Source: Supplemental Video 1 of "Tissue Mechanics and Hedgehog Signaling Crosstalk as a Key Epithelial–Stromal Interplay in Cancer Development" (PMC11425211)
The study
The authors use mouse models of tongue and oesophageal injury, human tissue and cultured oral epithelial cells to study how matrix stiffness and Hedgehog signalling act in oral and oesophageal cancer development.

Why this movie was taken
It belongs to a collective migration assay. HSC3 cells (human oral squamous carcinoma line) were confined by a PDMS mold on an RGD-functionalised methacrylated hyaluronic acid hydrogel, soft (5 kPa) or stiff (20 kPa), for 24 h, then filmed in medium with 1% serum and mitomycin C. From the text order this is probably the soft gel without the GLI2 inhibitor GANT61, but no label confirms the condition. Single brightfield panel, no fluorescent marker, 20x, images every 20 min over 18 h; printed clock 00:00:00 to 18:00:00. The thick lines are drawn by the authors: green is the initial position of the cells, blue the final position. Red scale bar unlabelled, probably 100 µm as in the matching figure.

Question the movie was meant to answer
Does the edge of the cell group change position over 18 h on this substrate, by how much, and how do cells at the edge behave?

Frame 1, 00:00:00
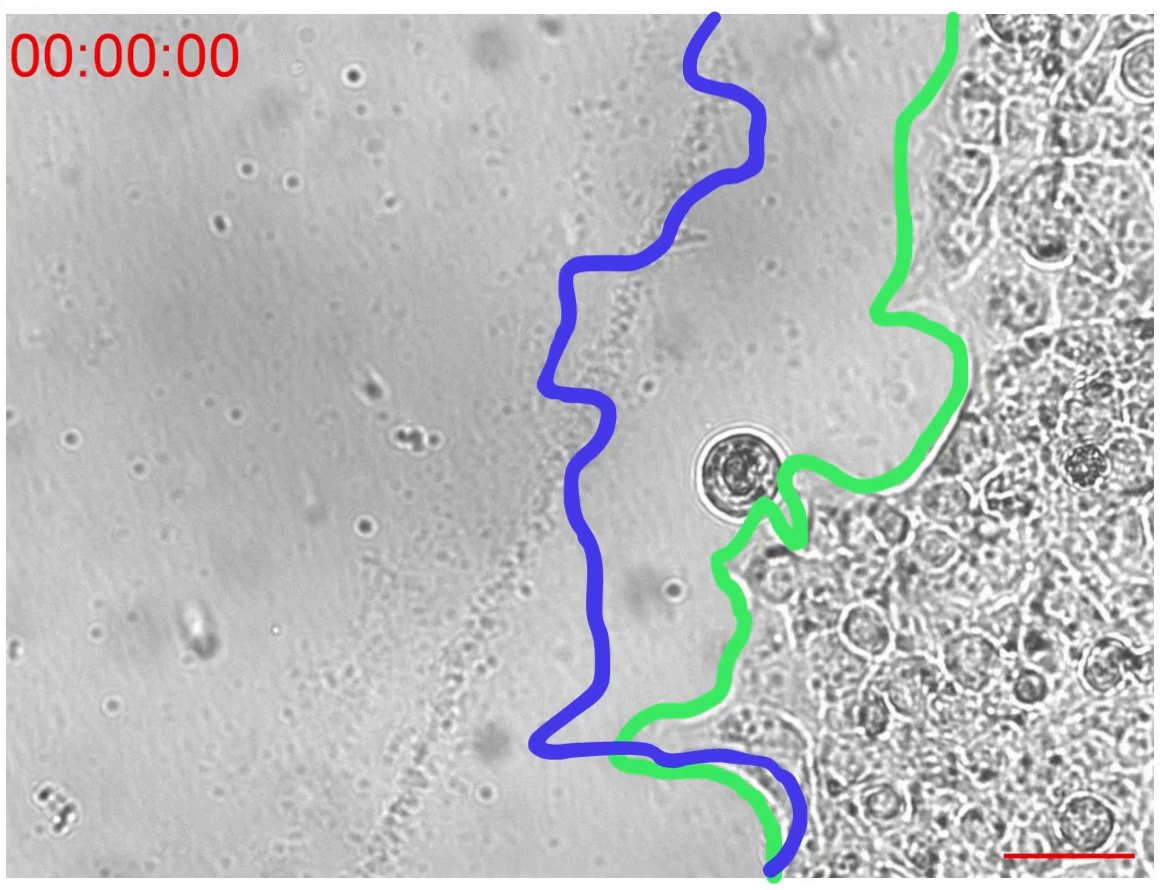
HSC3 carcinoma cells form a crowded epithelial sheet beside bare hydrogel, their free edge newly released from the mold. RGD peptides in the gel offer integrins a foothold. In other epithelial sheets, edge cells extend Rac- and Arp2/3-driven lamellipodia, pull on new adhesions through actomyosin, and draw followers along through cell-cell junctions. Gel stiffness sets how much resistance those adhesions meet, and the study asks how this links to Hedgehog/GLI2 signalling. Mitomycin C blocks DNA replication, so any advance should come mainly from migration and spreading rather than new cells.

At time zero the sheet is close-packed and granular, with bright boundaries between neighbours, but its margin is already uneven: a concave bay lies beside a bulge, and further along one flat, broad cell projects into the free space, probably already spreading. No cell is yet clearly a leader. A refractile round cell sits just outside the margin, weakly attached, dying or rounded for division; one frame cannot tell. If the bar is 100 µm, it is over 60 µm wide, large for one HSC3 cell, so distances are provisional. The authors' final outline lies ahead of most of the starting edge but not its lowest stretch, so advance should be uneven.

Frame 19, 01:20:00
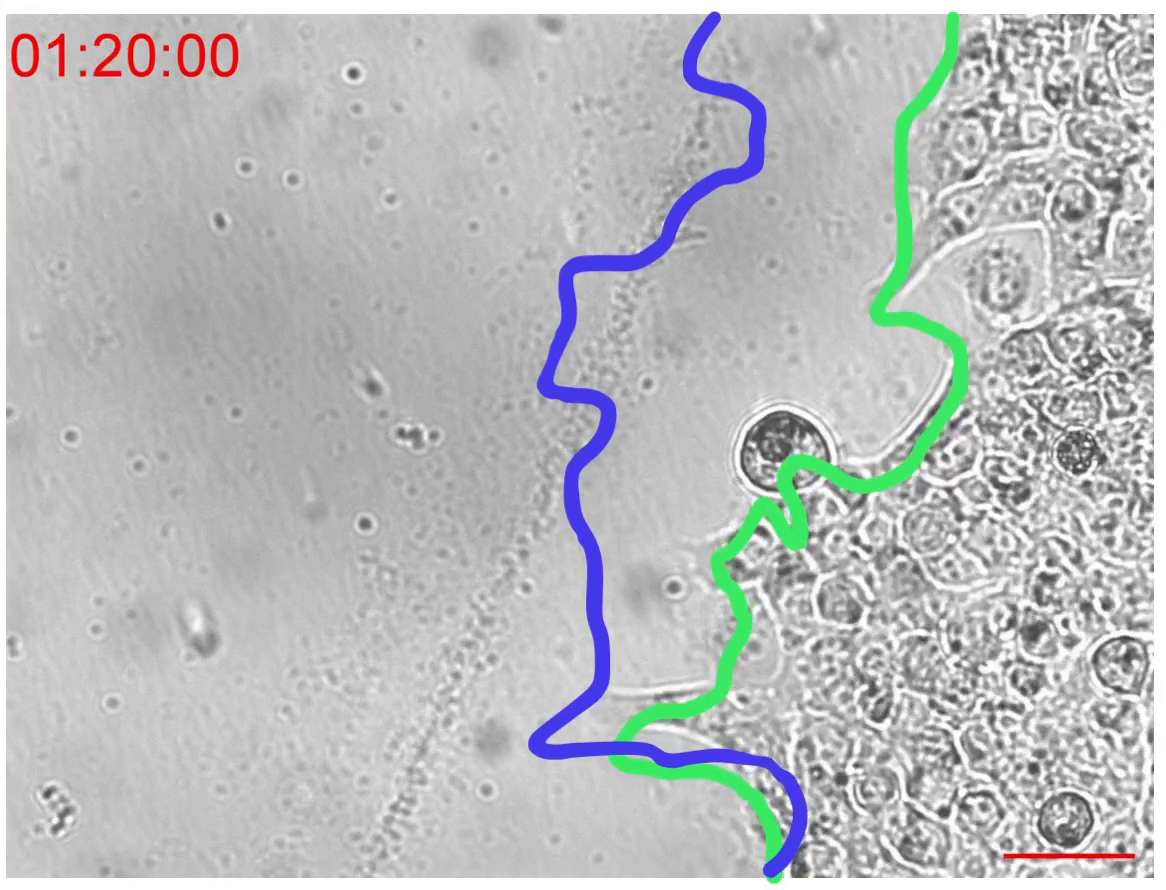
The sheet has begun to spread into the free space by flattening individual edge cells, not by advancing as one front. The broad cell low on the margin now sends a thin, organelle-poor lamella beyond its starting outline, and another faint sheet protrudes further up. Across the bay, an edge cell has flattened until its nucleus and full outline stand clear, and its margin curves smoothly toward the gap. This fits actin-driven protrusion held by integrins on RGD, though neither is labelled here. The bay's own edge has barely moved, so the response at the margin is local.

Behind the margin, cells shift and exchange positions, but the jostling already has a bias: they drift slowly toward the free edge and along it, at only a few micrometres per hour outward. With so little protrusion at the front yet, relaxation of a crowded sheet after release explains this at least as well as followers being pulled.

The round cell stays round and drifts to the sheet edge, probably loosely attached and tugged by a neighbour or pushed by flow. With no split or spreading in 80 minutes, ordinary division looks less likely, but a stalled mitosis or dying cell remains possible.

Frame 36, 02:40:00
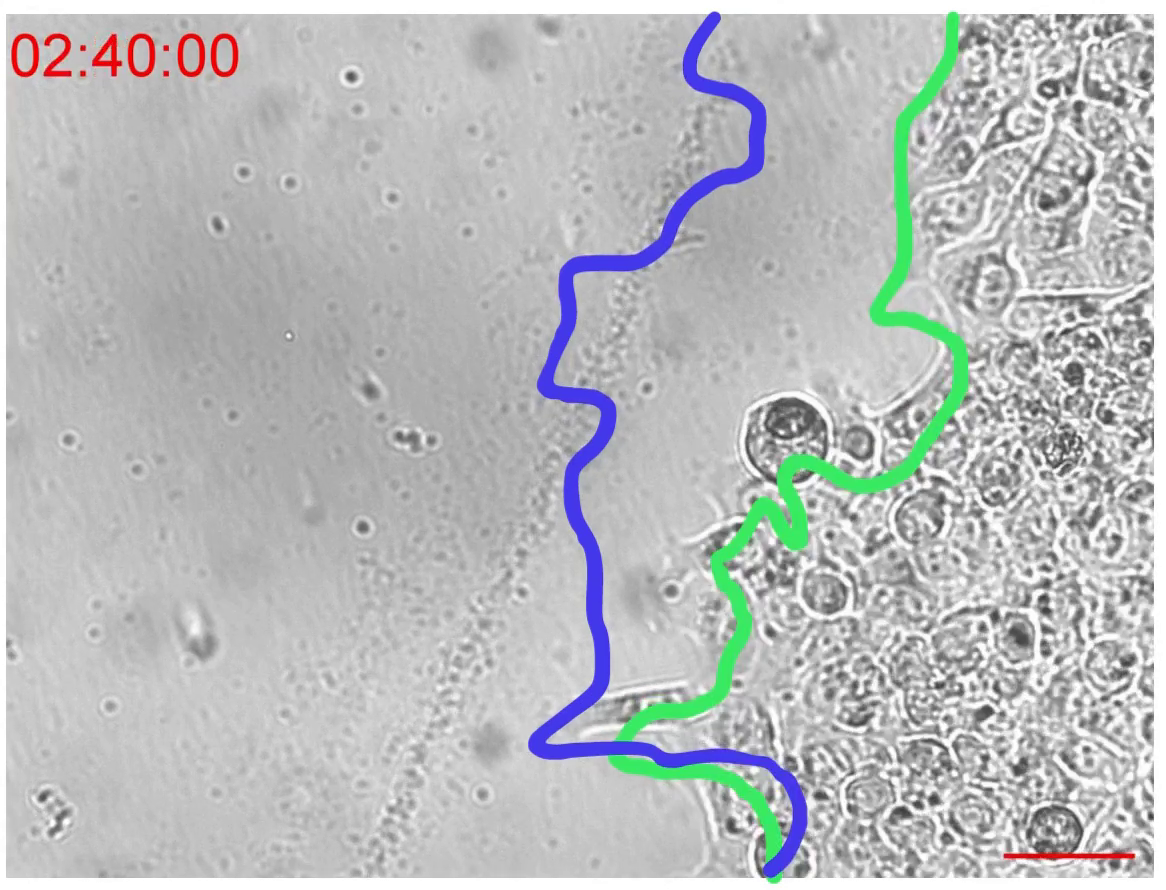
The bay has started to fill: after lying almost still until about 02:00, its edge cells push a thin lamella with granular cytoplasm behind it past their starting outline. Release from the mold alone therefore does not set the timing. Cells probably need time to build protrusions and adhesions, and local crowding may help push them outward.

At the low projection, granular cytoplasm now occupies the formerly clear lamella, suggesting that the cell's contents are following its protrusion. Just below, another edge cell spreads beyond its original border. The authors' final outline lies behind this point, so this gain should not last. Across the bay, cells behind the margin show broader, more angular outlines, consistent with flattening. The interior now drifts toward the free edge together, at roughly 7 µm per hour if the bar is 100 µm, so the advance is not confined to the edge row; push from crowding and pull from the front would look alike here.

The round cell's cytoplasm has cleared around a compact dark mass, and a small round body appears beside it by 02:20. Degeneration now seems more likely than division, although the body could be a bleb, a fragment or a separate cell.

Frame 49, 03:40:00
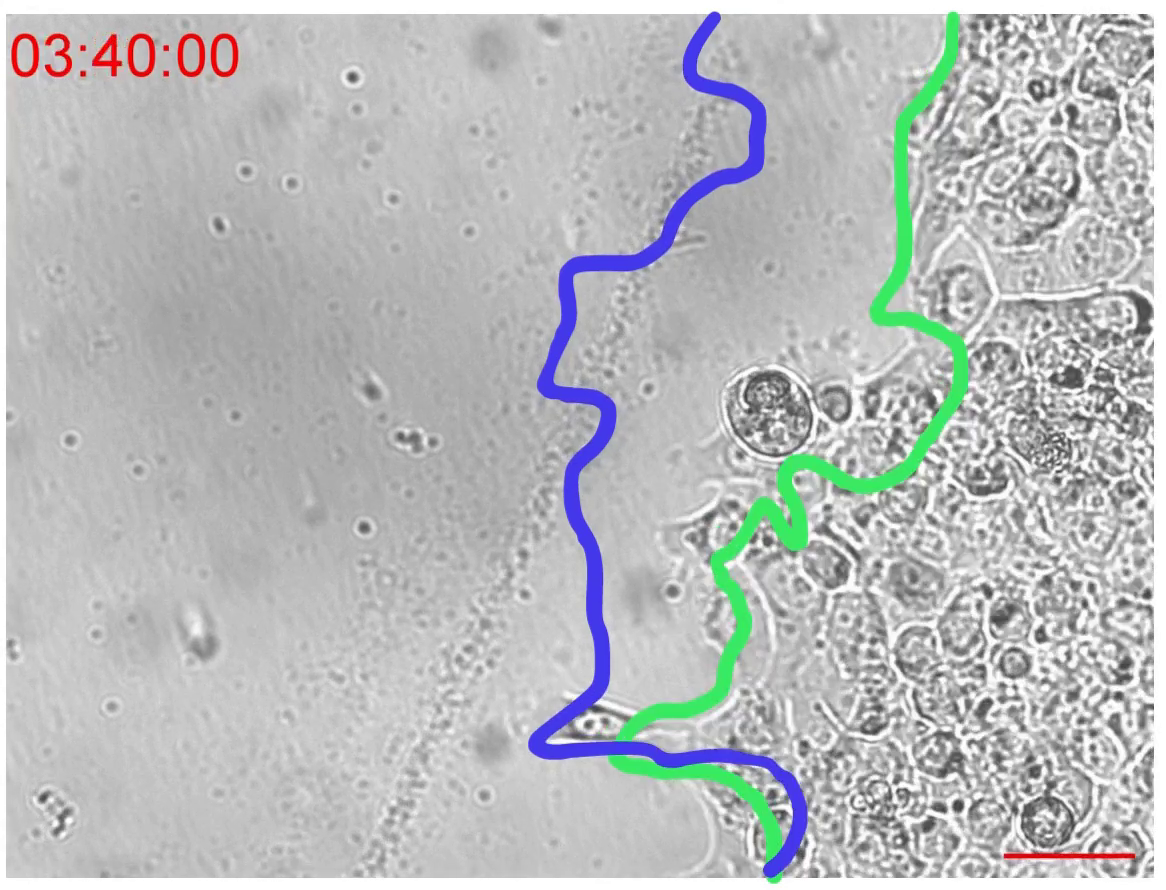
The edge cells now move their bodies into ground first taken by thin protrusions. In the bay, granular cytoplasm fills much of the area behind the lamella noted earlier, while a narrow ruffled fringe works ahead of it. Below the round cell, another edge cell turns a thin streak into a pointed, cytoplasm-filled protrusion. Actomyosin contraction against integrin adhesions probably pulls these bodies forward, and the cells behind them continue to drift outward.

The low projecting cell narrows into a spindle, its body shifting outward close to the tip of the authors' final outline. It looks like a leader, but the sheet beside it has not followed: a smooth margin now shows just behind the starting edge there, either slight withdrawal or a clearer view of a thin lamella. The upper edge hardly advances, although one cell there becomes sharply angular, probably under junctional tension.

The first cell death occurs inside the sheet, behind the lowest margin: a cell that is round and smooth at 03:00 is a cluster of small blebs by 03:20 and separates into pieces by 03:40, which fits apoptosis. The refractile round cell and its small companion shift outward together without dividing, and its interior becomes more vesicular, so degeneration is favoured there too, though one cell engulfed by another would look similar.

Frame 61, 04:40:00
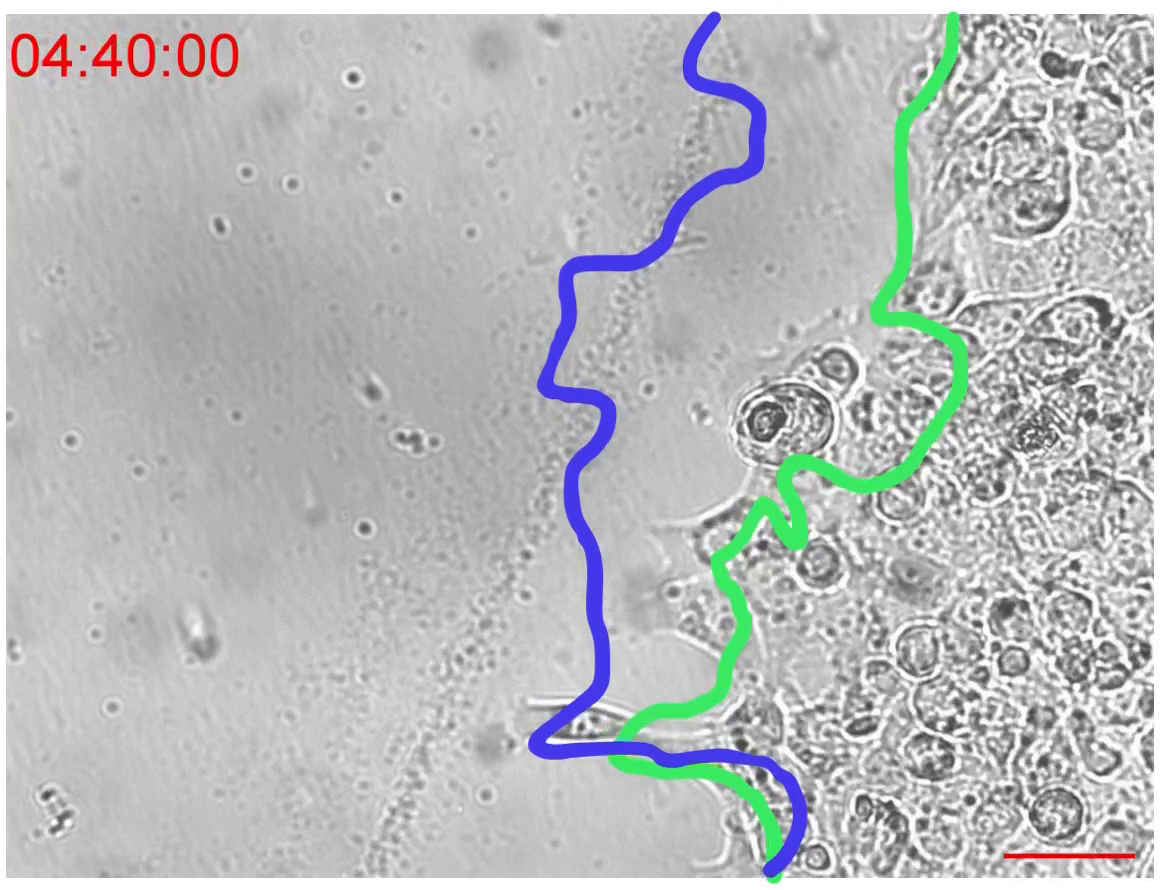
The edge is advancing through individual cells that stretch or retract independently. The low leader stretches further, its tip passing the final outline while a thin tail runs back to the sheet. Its front probably pulls faster than its rear adhesions or junctions release, so it has not clearly detached. Just below it, the lamella draws back toward the starting edge, so the earlier gain there was indeed temporary.

Between the leader and the pointed protrusion, granular cytoplasm now spreads past the starting line. This favours a thin lamella over withdrawal as the explanation for the smooth margin seen there earlier. On the upper edge, the angular cell loses its sharp corners and shifts outward to the starting line, so any tension was short-lived.

The round cell now holds a compact, off-centre body in clearer cytoplasm, consistent with degeneration or an engulfed cell. Its companion shifts around it, which suggests a separate body or a loosely held fragment. Interior cells still drift outward on average, but less uniformly than before.

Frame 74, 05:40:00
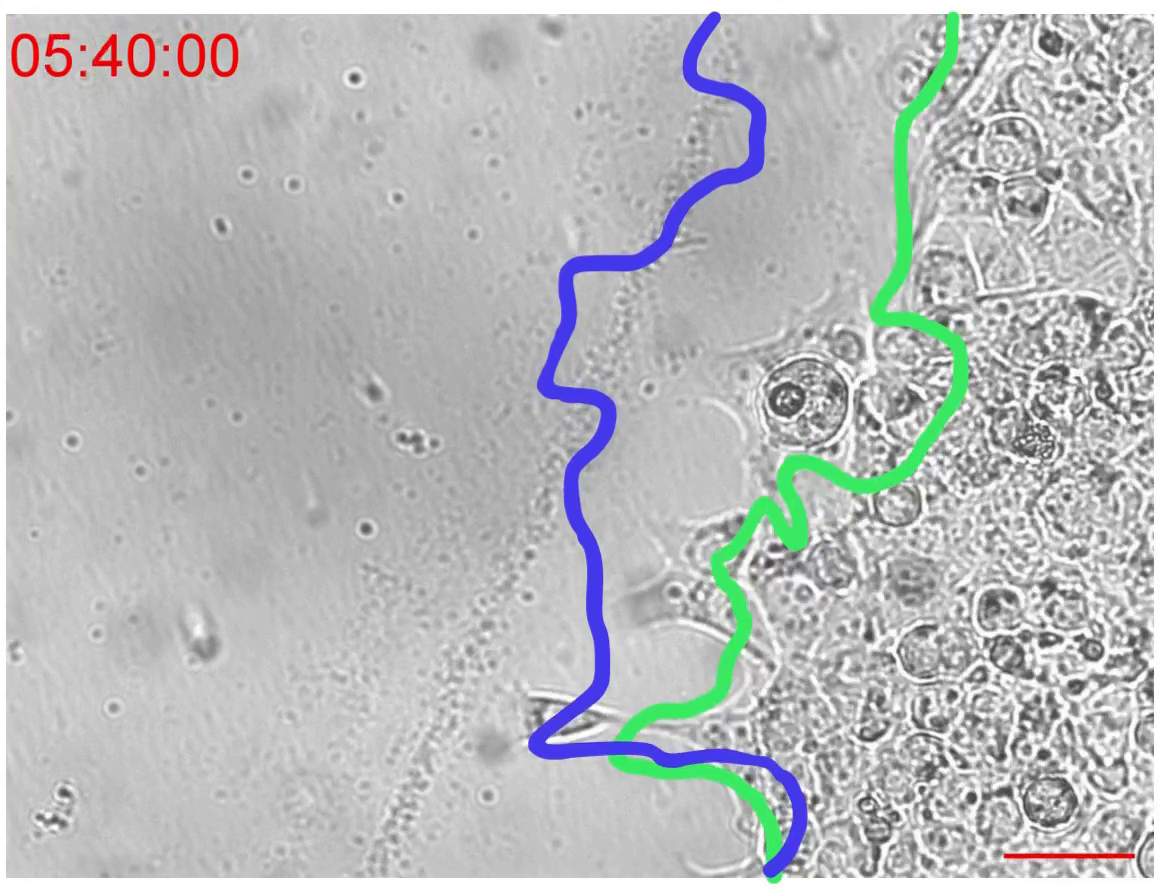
The bay's edge cells now push past the round cell: by 05:40 smooth, curved lamella borders stand ahead of it on bare gel. The round cell moves back toward the sheet as these borders appear, so it is not driving the advance. It may be resting on the spreading cells and drawn inward by rearward actin flow, or simply tugged by neighbours. Its compact inclusion persists without division.

Advance is still uneven. The leader holds near its earlier position while its tail becomes fainter, suggesting that rear attachment or weak traction stalls it. Between it and the pointed protrusion, the margin forms a smooth inward arc, consistent with actomyosin tension between two anchored points; some of the earlier spread there is lost.

The upper edge, slow until now, sends granular cytoplasm just past its starting line. Cells behind it stretch, with long streaks and straight boundaries, probably under junctional tension. The interior again drifts outward together, so cells beyond the edge row may now be drawn forward mechanically as well as pushed by crowding; brightfield cannot separate the two.

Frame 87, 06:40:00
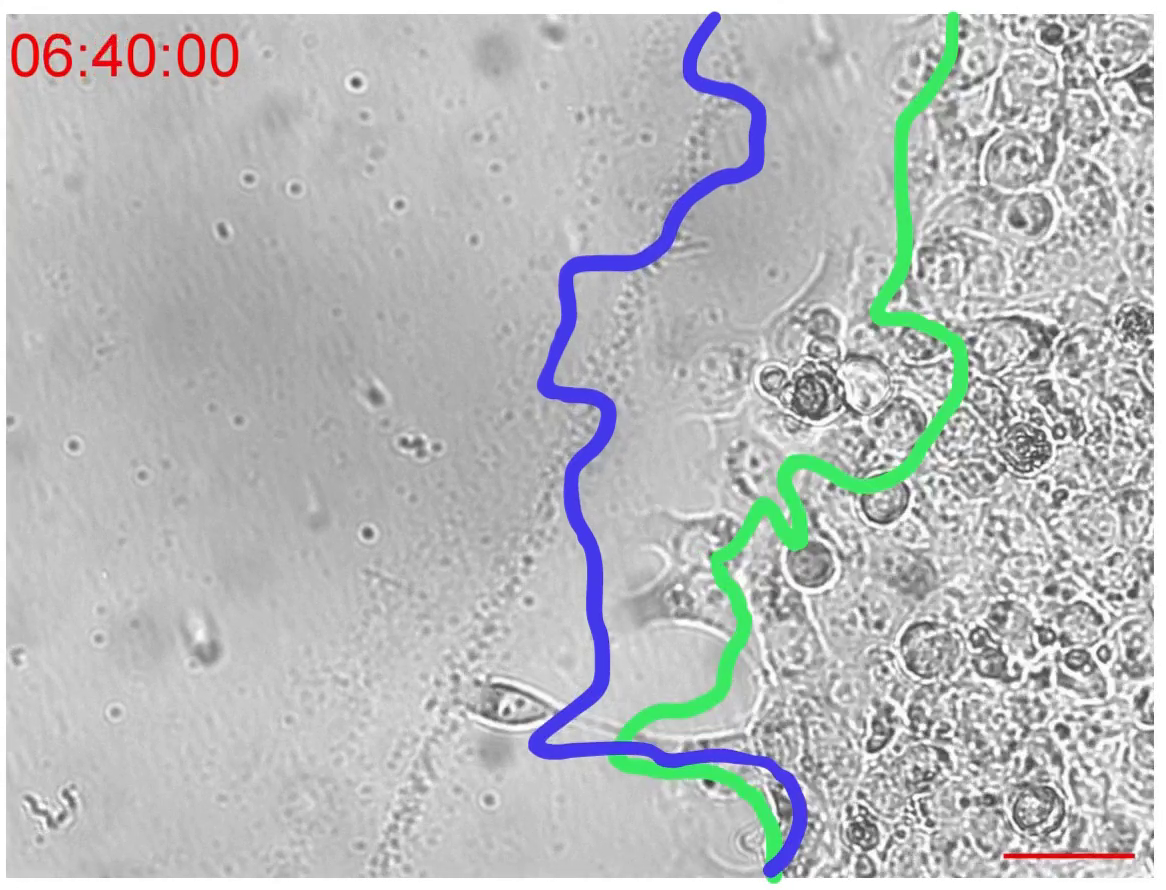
The round cell dies, settling the earlier question in favour of degeneration. It is intact at 06:00, but by 06:20 it has collapsed around its dark inclusion with a large clear bleb attached, and by 06:40 several blebs surround a shrunken core. Such abrupt shrinkage and blebbing fits apoptosis, in which caspase-activated ROCK drives cortical contraction, though swollen, clear blebs also suggest membrane failure. Mitomycin C damage, low serum or poor attachment could contribute. Another cell just behind the margin rounds up, but its fate is unclear.

The leader was only pausing: its spindle-shaped body now moves well beyond the final outline, while a thin tail still tethers it to the sheet. It must therefore retreat, detach or be left out of that outline. The margin behind it remains a taut inward arc, so traction is not recruiting followers there.

Near the dying cell, granular cytoplasm enters the lamella below it, so spreading continues. Upper-edge cells lose their streaks and become rounder, so any pull there eases, yet cells deeper in the sheet keep drifting outward. Crowding pressure may therefore carry them as much as traction from the edge.

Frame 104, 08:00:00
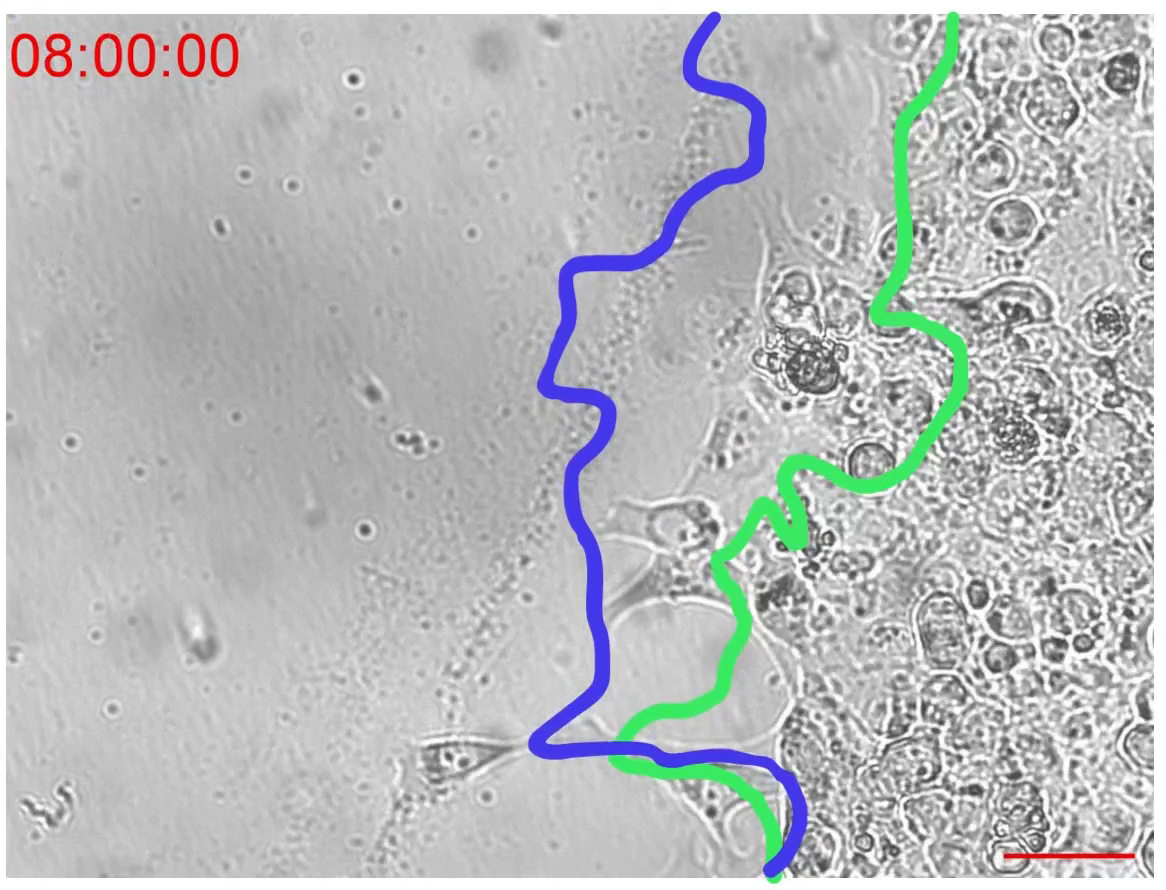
Cell death spreads while neighbours keep advancing. The cell that had rounded up just behind the margin is smooth at 06:40 but in pieces by 07:00, with a bleb beside it, and its debris stays in place. Deeper in the sheet, toward its lower end, a large round cell present since the start swells a clear bleb by 07:20 and breaks into several bodies by 08:00. Such rapid fragmentation fits apoptosis, though brightfield cannot exclude lytic death. The dead cell in the bay loses its large clear bleb by 07:20 and remains a dark, blebbing clump, with no clear sign of neighbours engulfing it.

At the pointed protrusion, two cells now extend bodies and broad lamellae almost to the final outline, suggesting firm traction. The arc below them has instead cut deeper into the sheet, consistent with tension between its anchored ends outpacing local adhesion.

The leader shortens, then re-elongates and moves further out, as in cycles of rear retraction and renewed protrusion. Its tail is too faint to tell whether it remains tethered. Near the bay, lamellae spread toward the upper edge, and the lowest margin pushes out again, probably temporarily.

